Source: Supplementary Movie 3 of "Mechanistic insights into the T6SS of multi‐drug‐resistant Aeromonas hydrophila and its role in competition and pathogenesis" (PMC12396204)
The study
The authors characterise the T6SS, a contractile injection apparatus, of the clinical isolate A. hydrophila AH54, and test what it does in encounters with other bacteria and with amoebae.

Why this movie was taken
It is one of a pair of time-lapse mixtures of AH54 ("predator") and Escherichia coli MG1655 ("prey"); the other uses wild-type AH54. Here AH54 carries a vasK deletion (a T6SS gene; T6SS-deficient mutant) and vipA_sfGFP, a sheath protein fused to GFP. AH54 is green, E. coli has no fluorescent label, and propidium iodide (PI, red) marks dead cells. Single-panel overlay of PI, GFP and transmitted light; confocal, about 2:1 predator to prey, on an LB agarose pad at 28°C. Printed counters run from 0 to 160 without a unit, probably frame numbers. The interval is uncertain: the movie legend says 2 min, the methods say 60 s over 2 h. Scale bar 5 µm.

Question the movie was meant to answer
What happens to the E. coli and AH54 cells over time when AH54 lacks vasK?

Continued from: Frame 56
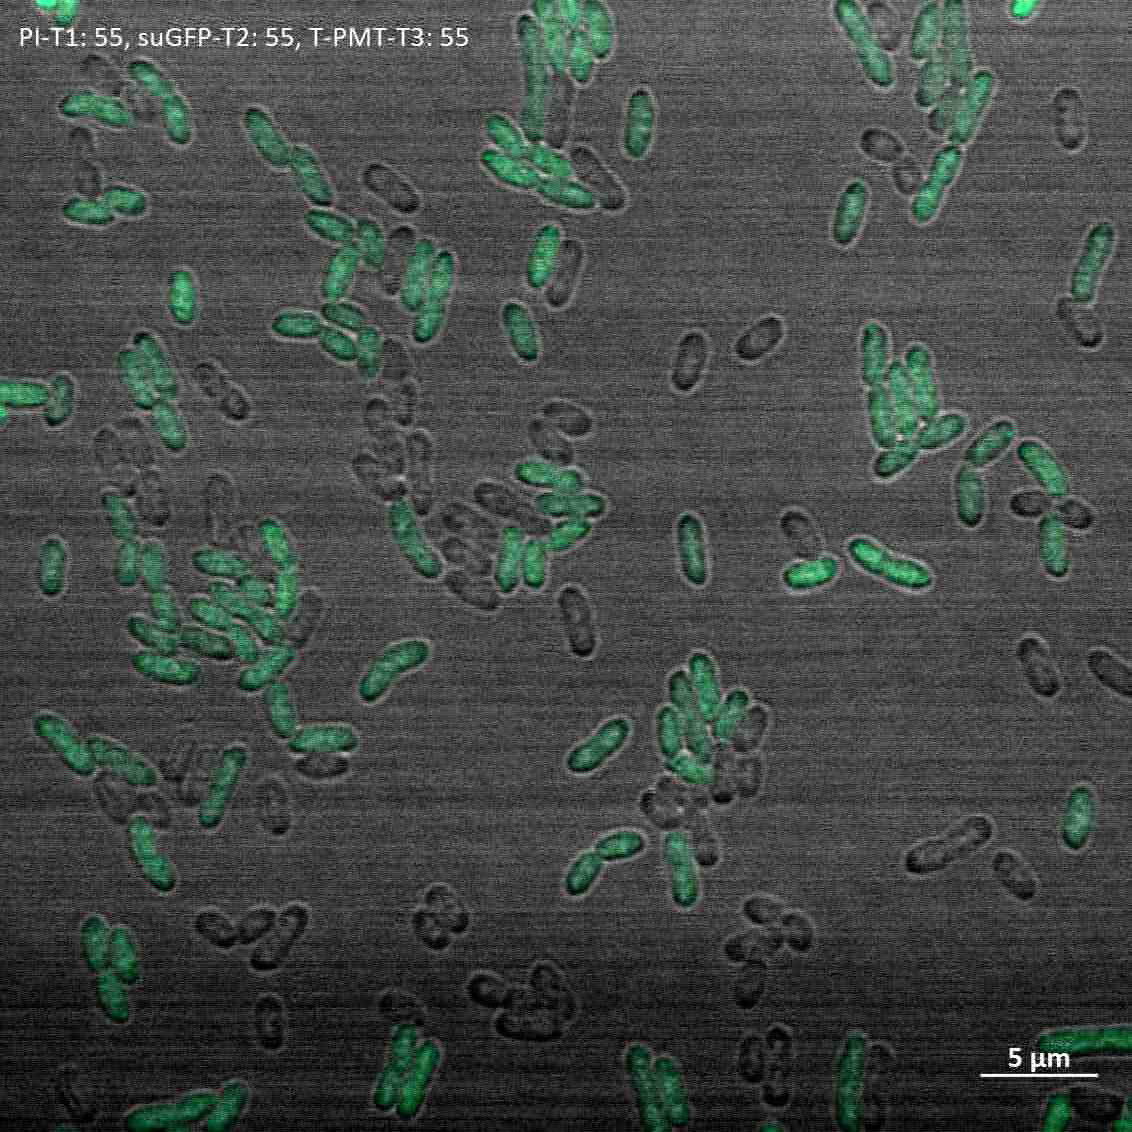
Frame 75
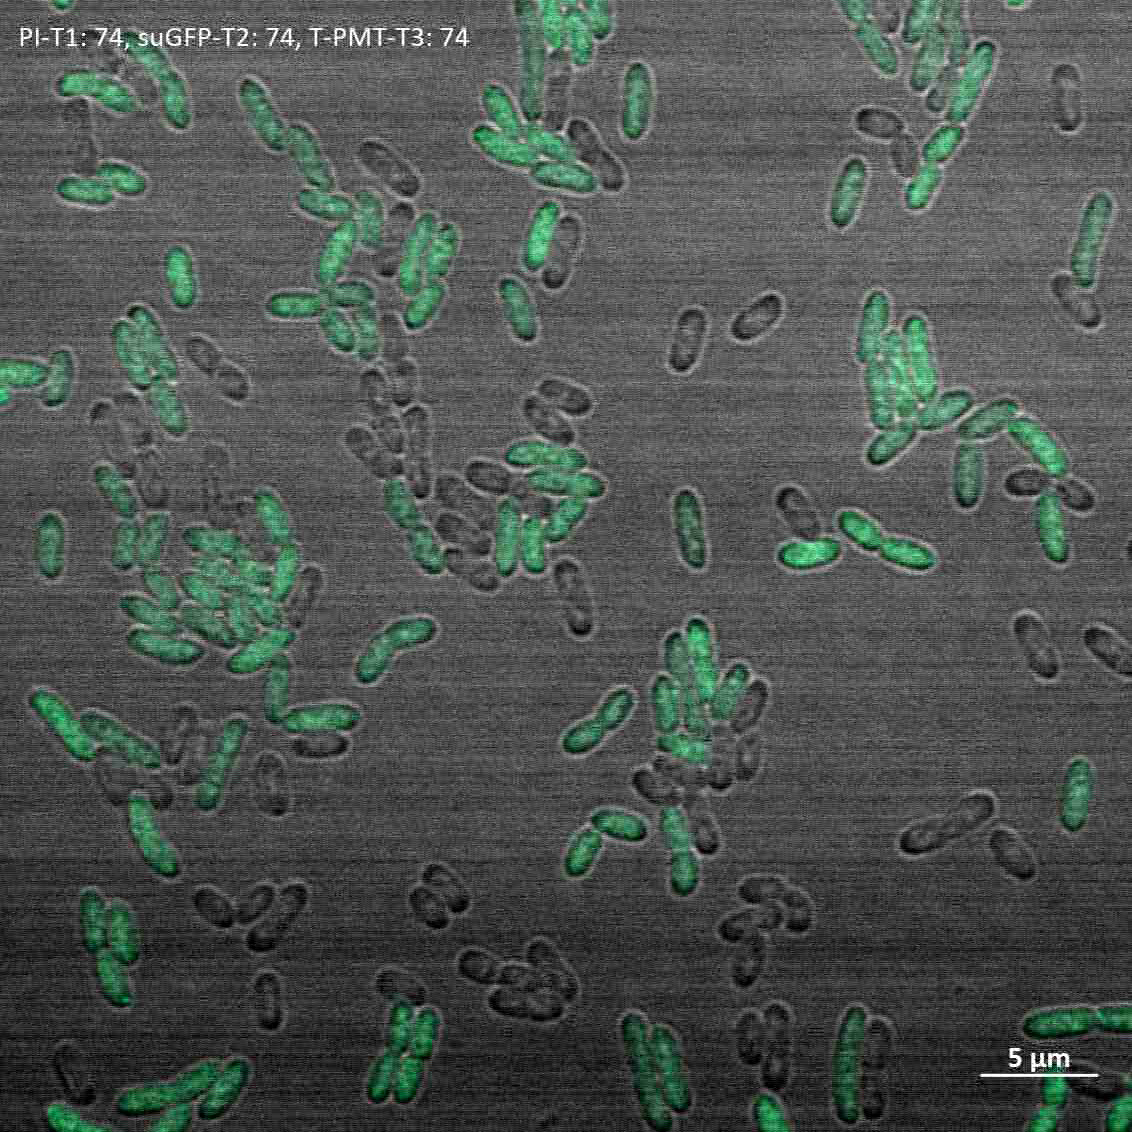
AH54 septation is now reaching its late stages, and E. coli is advancing through division even while touching the vasK mutant. Over these 19 counts (19 to 38 minutes), the bright AH54 rod's notch deepens until its halves are almost separate, and several other AH54 cells pinch into two lobes. One AH54 cell in a side-by-side pair forms a distinct lower daughter that swings outward, as expected when the last shared wall is cleaved and the growing halves push apart.

E. coli is slower, but a rod lying flank to flank with an AH54 cell near the lower edge now has a clear waist, as does one against an upper cluster. Contact therefore neither permeabilises these prey to PI nor visibly blocks constriction, which argues against both lethal and strongly growth-arresting delivery. The long isolated E. coli rod remains joined.

VipA-sfGFP stays diffuse in both AH54 lobes without clear extended sheaths, so daughters appear to inherit a mostly unassembled pool. The polar focus in the earlier divided cell is back at the same outer pole by count 59 and recurs to 74, so it probably had only left focus. In V. cholerae, mutants of the membrane complex or baseplate also carry polar foci, read as aggregated sheath protein (PMC7545191).

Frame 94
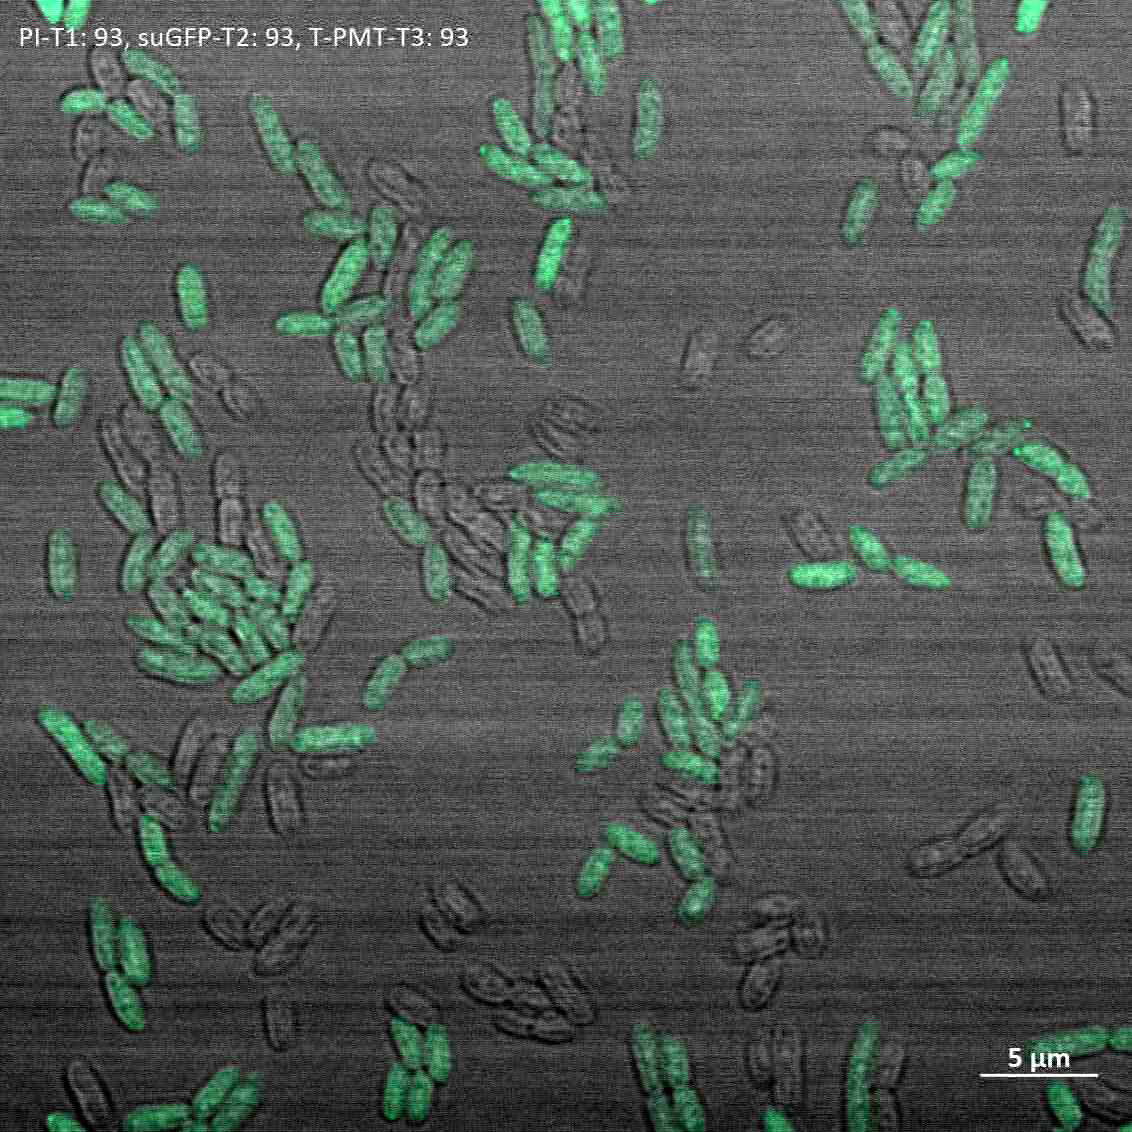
Several late-stage AH54 divisions are now resolving into daughters, so growth outlasts the loss of VasK. The bent, waisted AH54 cell below the large left-hand cluster hinges open into two rods with only a narrow junction between them, and another near the central cluster does the same. Amidases probably split the shared septal wall while elongation pushes the halves apart.

E. coli is following, even in contact. A prey rod abutting the left-hand AH54 cluster, nearly invisible before, now shows a complete outline with a partition across it, as expected of two compartments end to end; it had evidently not lysed. The long isolated rod's waist is also deeper, though its halves still touch. Prey bodies look pale everywhere because focus has shifted, and none fills with PI.

VipA-sfGFP remains largely diffuse. Small foci mark the ends of a few AH54 cells in the right-hand cluster. One is the polar focus followed since the start, still at the outer pole of the same daughter, so it fits a stable VipA deposit inherited through division better than a series of brief assemblies. No cell-spanning sheath is evident.

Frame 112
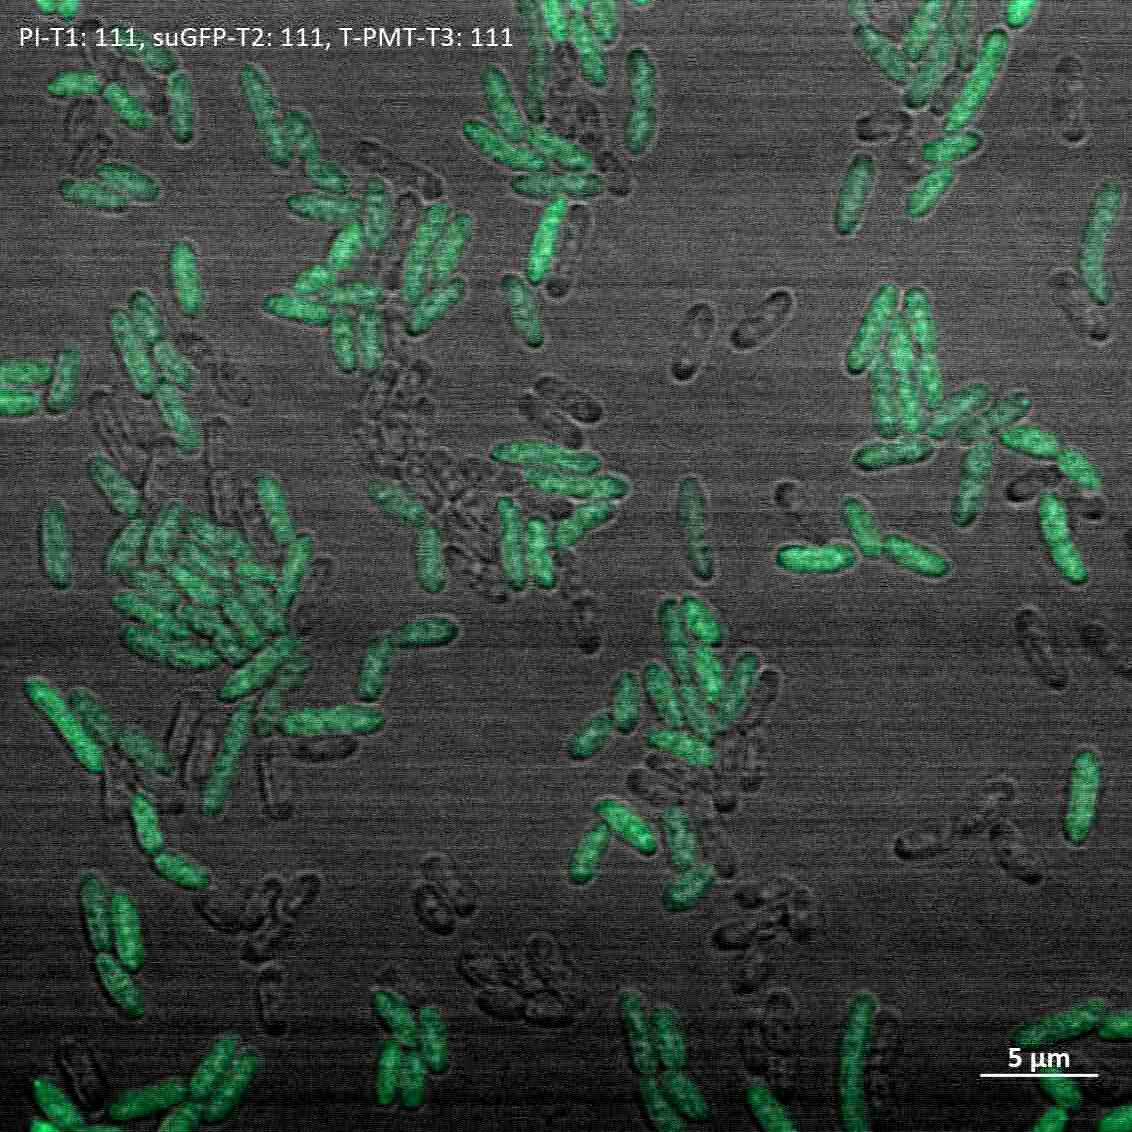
AH54 starts another set of divisions across these 18 counts (18 to 36 minutes), so the vasK mutant keeps growing while crowded against prey. In the upper cluster, a bright rod that was a single cylinder pinches into two lobes, and the lower cell of the chain leading into that cluster does the same. Near the right-hand cluster, another AH54 rod resolves into two bent halves, as expected when septal wall is being built and then split.

E. coli divides in the same crowd. The prey rod above the upper cluster, close against AH54, lengthens and pinches into two lobes by count 109, so contact with the mutant does not stop it building a septum. A prey rod beside the upper-left AH54 group retains a deep waist. The prey chain between AH54 clusters kept dense bodies and complete outlines until shortly before now, and its present patchy look appears in prey generally, so defocus explains it better than lysis. No cell fills with PI.

VipA-sfGFP stays mostly diffuse, without cell-spanning sheaths. The polar focus in the right-hand cluster is last distinct at count 105; disassembly and loss of focus cannot be separated.

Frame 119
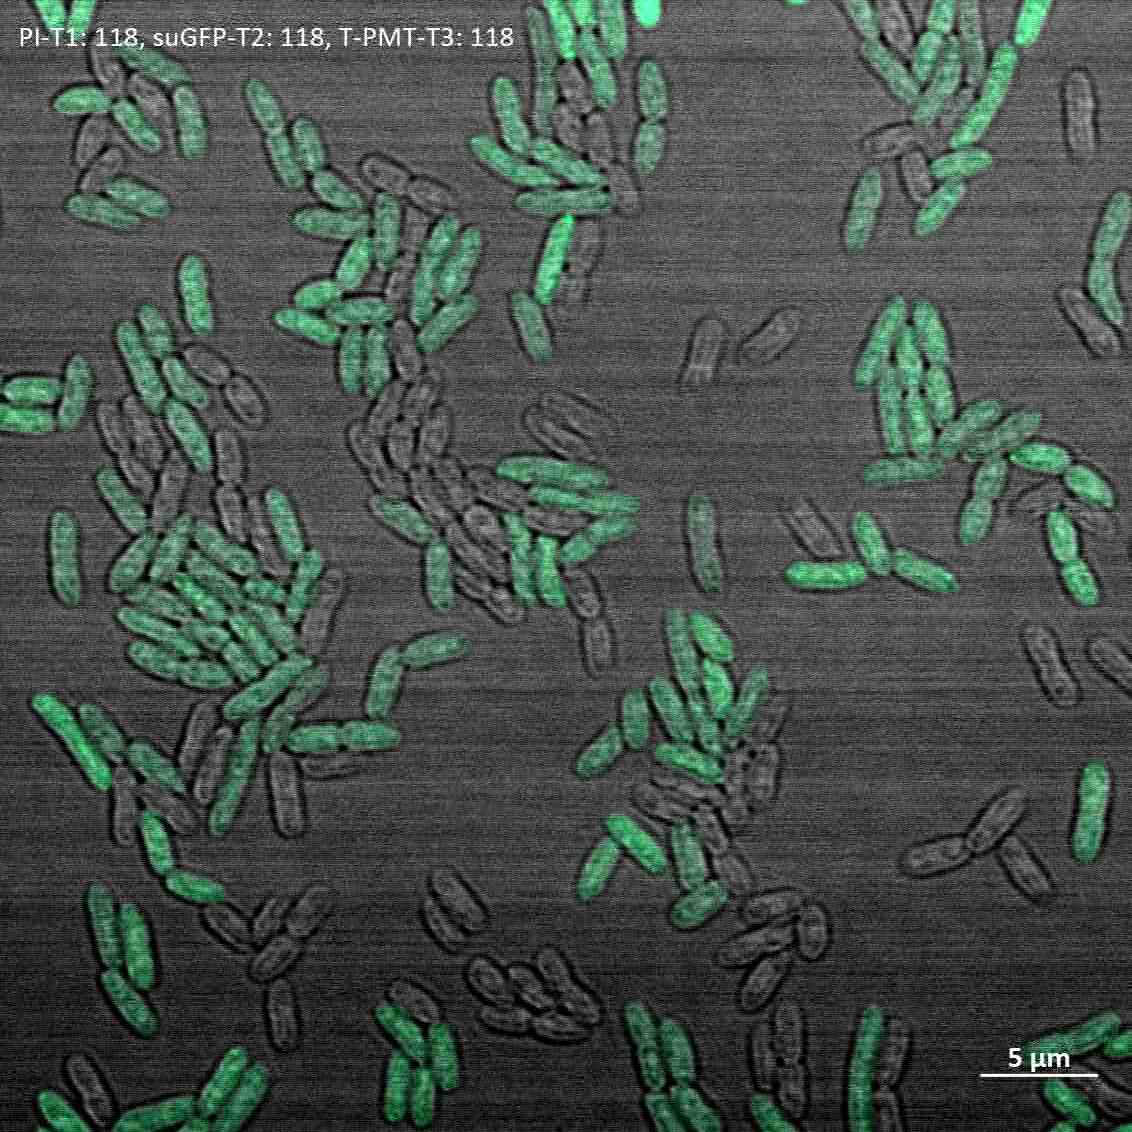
E. coli is intact and dividing within the mixed clusters after these seven counts (7 to 14 minutes). The prey chain threaded between AH54 groups, which had looked fragmented, is made of complete, tightly packed rods, several joined end to end. All prey regain their outlines together within one count, touching AH54 or not, so this is refocusing and confirms that the chain had not lysed. Prey against the left-hand and upper clusters show deep waists or narrow junctions, probably late septation that defocus had hidden, because they change little once sharp. No cell fills with PI, so even prolonged, crowded contact has not produced detectable envelope damage.

AH54 division also advances modestly: the horizontal rod below the large left-hand cluster now has two distinct lobes, though part of that may be clearer focus. VipA-sfGFP remains diffuse and slightly granular, without clear cell-spanning sheaths, even in AH54 cells pressed against prey. Contact therefore does not visibly restore sheath assembly without VasK.

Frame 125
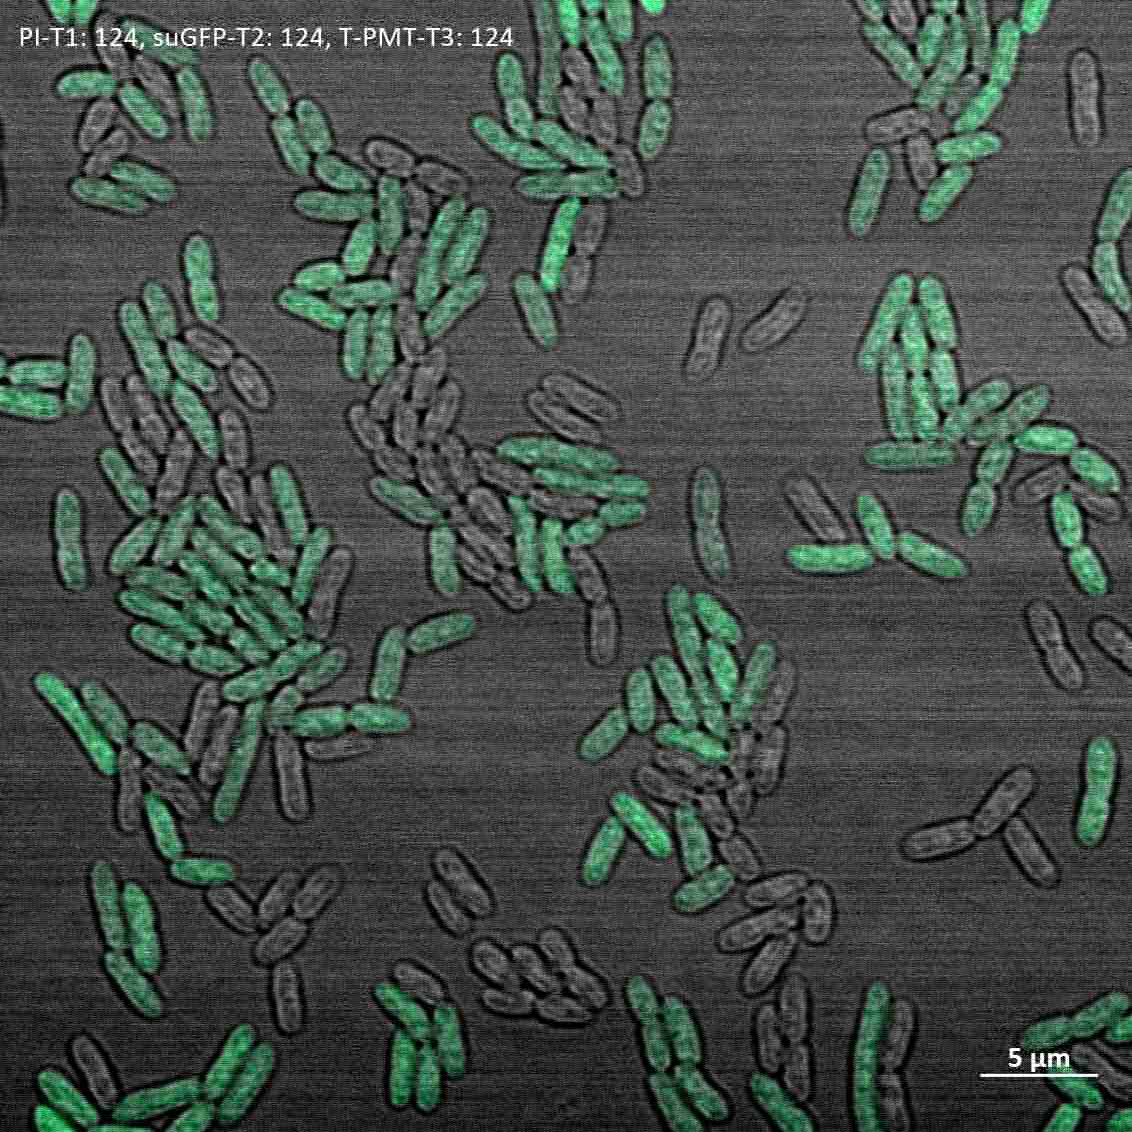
Both species continue dividing in the mixed clusters, but only modestly over these six counts (6 to 12 minutes). Isolated AH54 rods that were nearly straight-sided begin to show shallow mid-cell waists, including the dim one between the central and right-hand clusters and the brighter one near the right edge. This fits early septal ingrowth spreading to cells that divided later than their clustered neighbours, although part of the clearer outline is focus.

E. coli stays intact. The prey chain between AH54 groups keeps its tightly packed rods, and the prey pressed against the bright AH54 cell below the upper cluster now reads as two rods end to end, probably late septation that defocus had blurred. An isolated prey rod keeps its waist without separating, so the pause at constriction is not specific to contact. No cell fills with PI.

VipA-sfGFP remains diffuse and granular. A few tiny bright points in the large left-hand cluster are too faint to separate from noise, and no extended sheath appears.

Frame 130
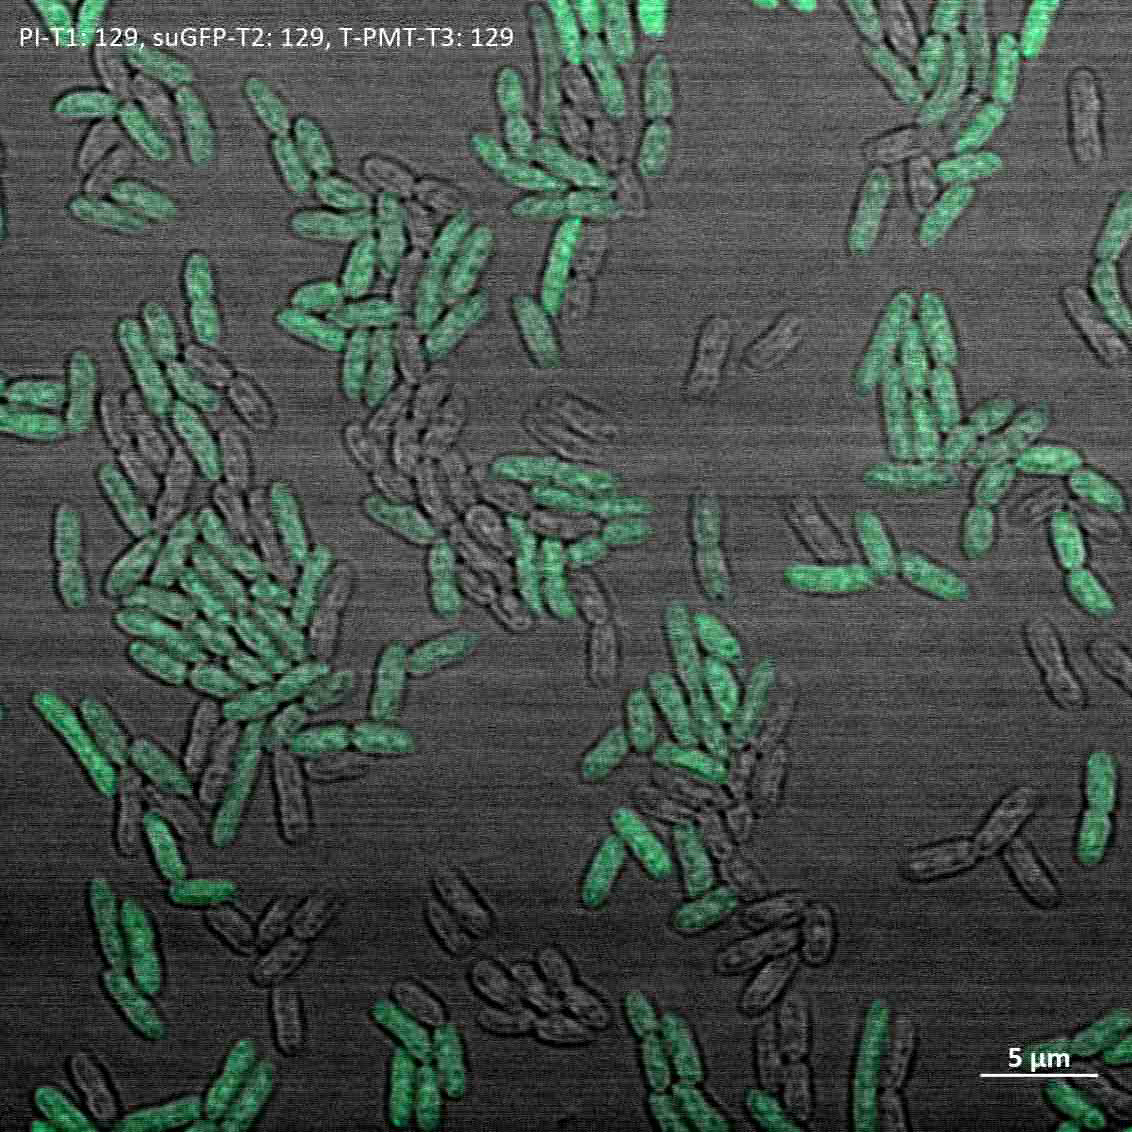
AH54 septation continues over these five counts (5 to 10 minutes) in the cells that divided later than their neighbours. The bright AH54 rod near the right edge, which had only a shallow waist, now has two distinct lobes. A lone rod beside the large left-hand cluster and a cell in an upper cluster also narrow at the middle. The deepening survives a loss and partial return of focus, so the shallow waists noted earlier were probably real septal ingrowth and not just sharper outlines.

E. coli remains intact beside the vasK mutant. Prey in the mixed clusters and isolated prey faded together and then regained much of their outlines together, which again argues against contact-dependent lysis, and no cell fills with PI. The waisted isolated prey rods stay joined, and no new prey separation is clear.

VipA-sfGFP stays diffuse in the constricting AH54 cells, without clear extended sheaths.

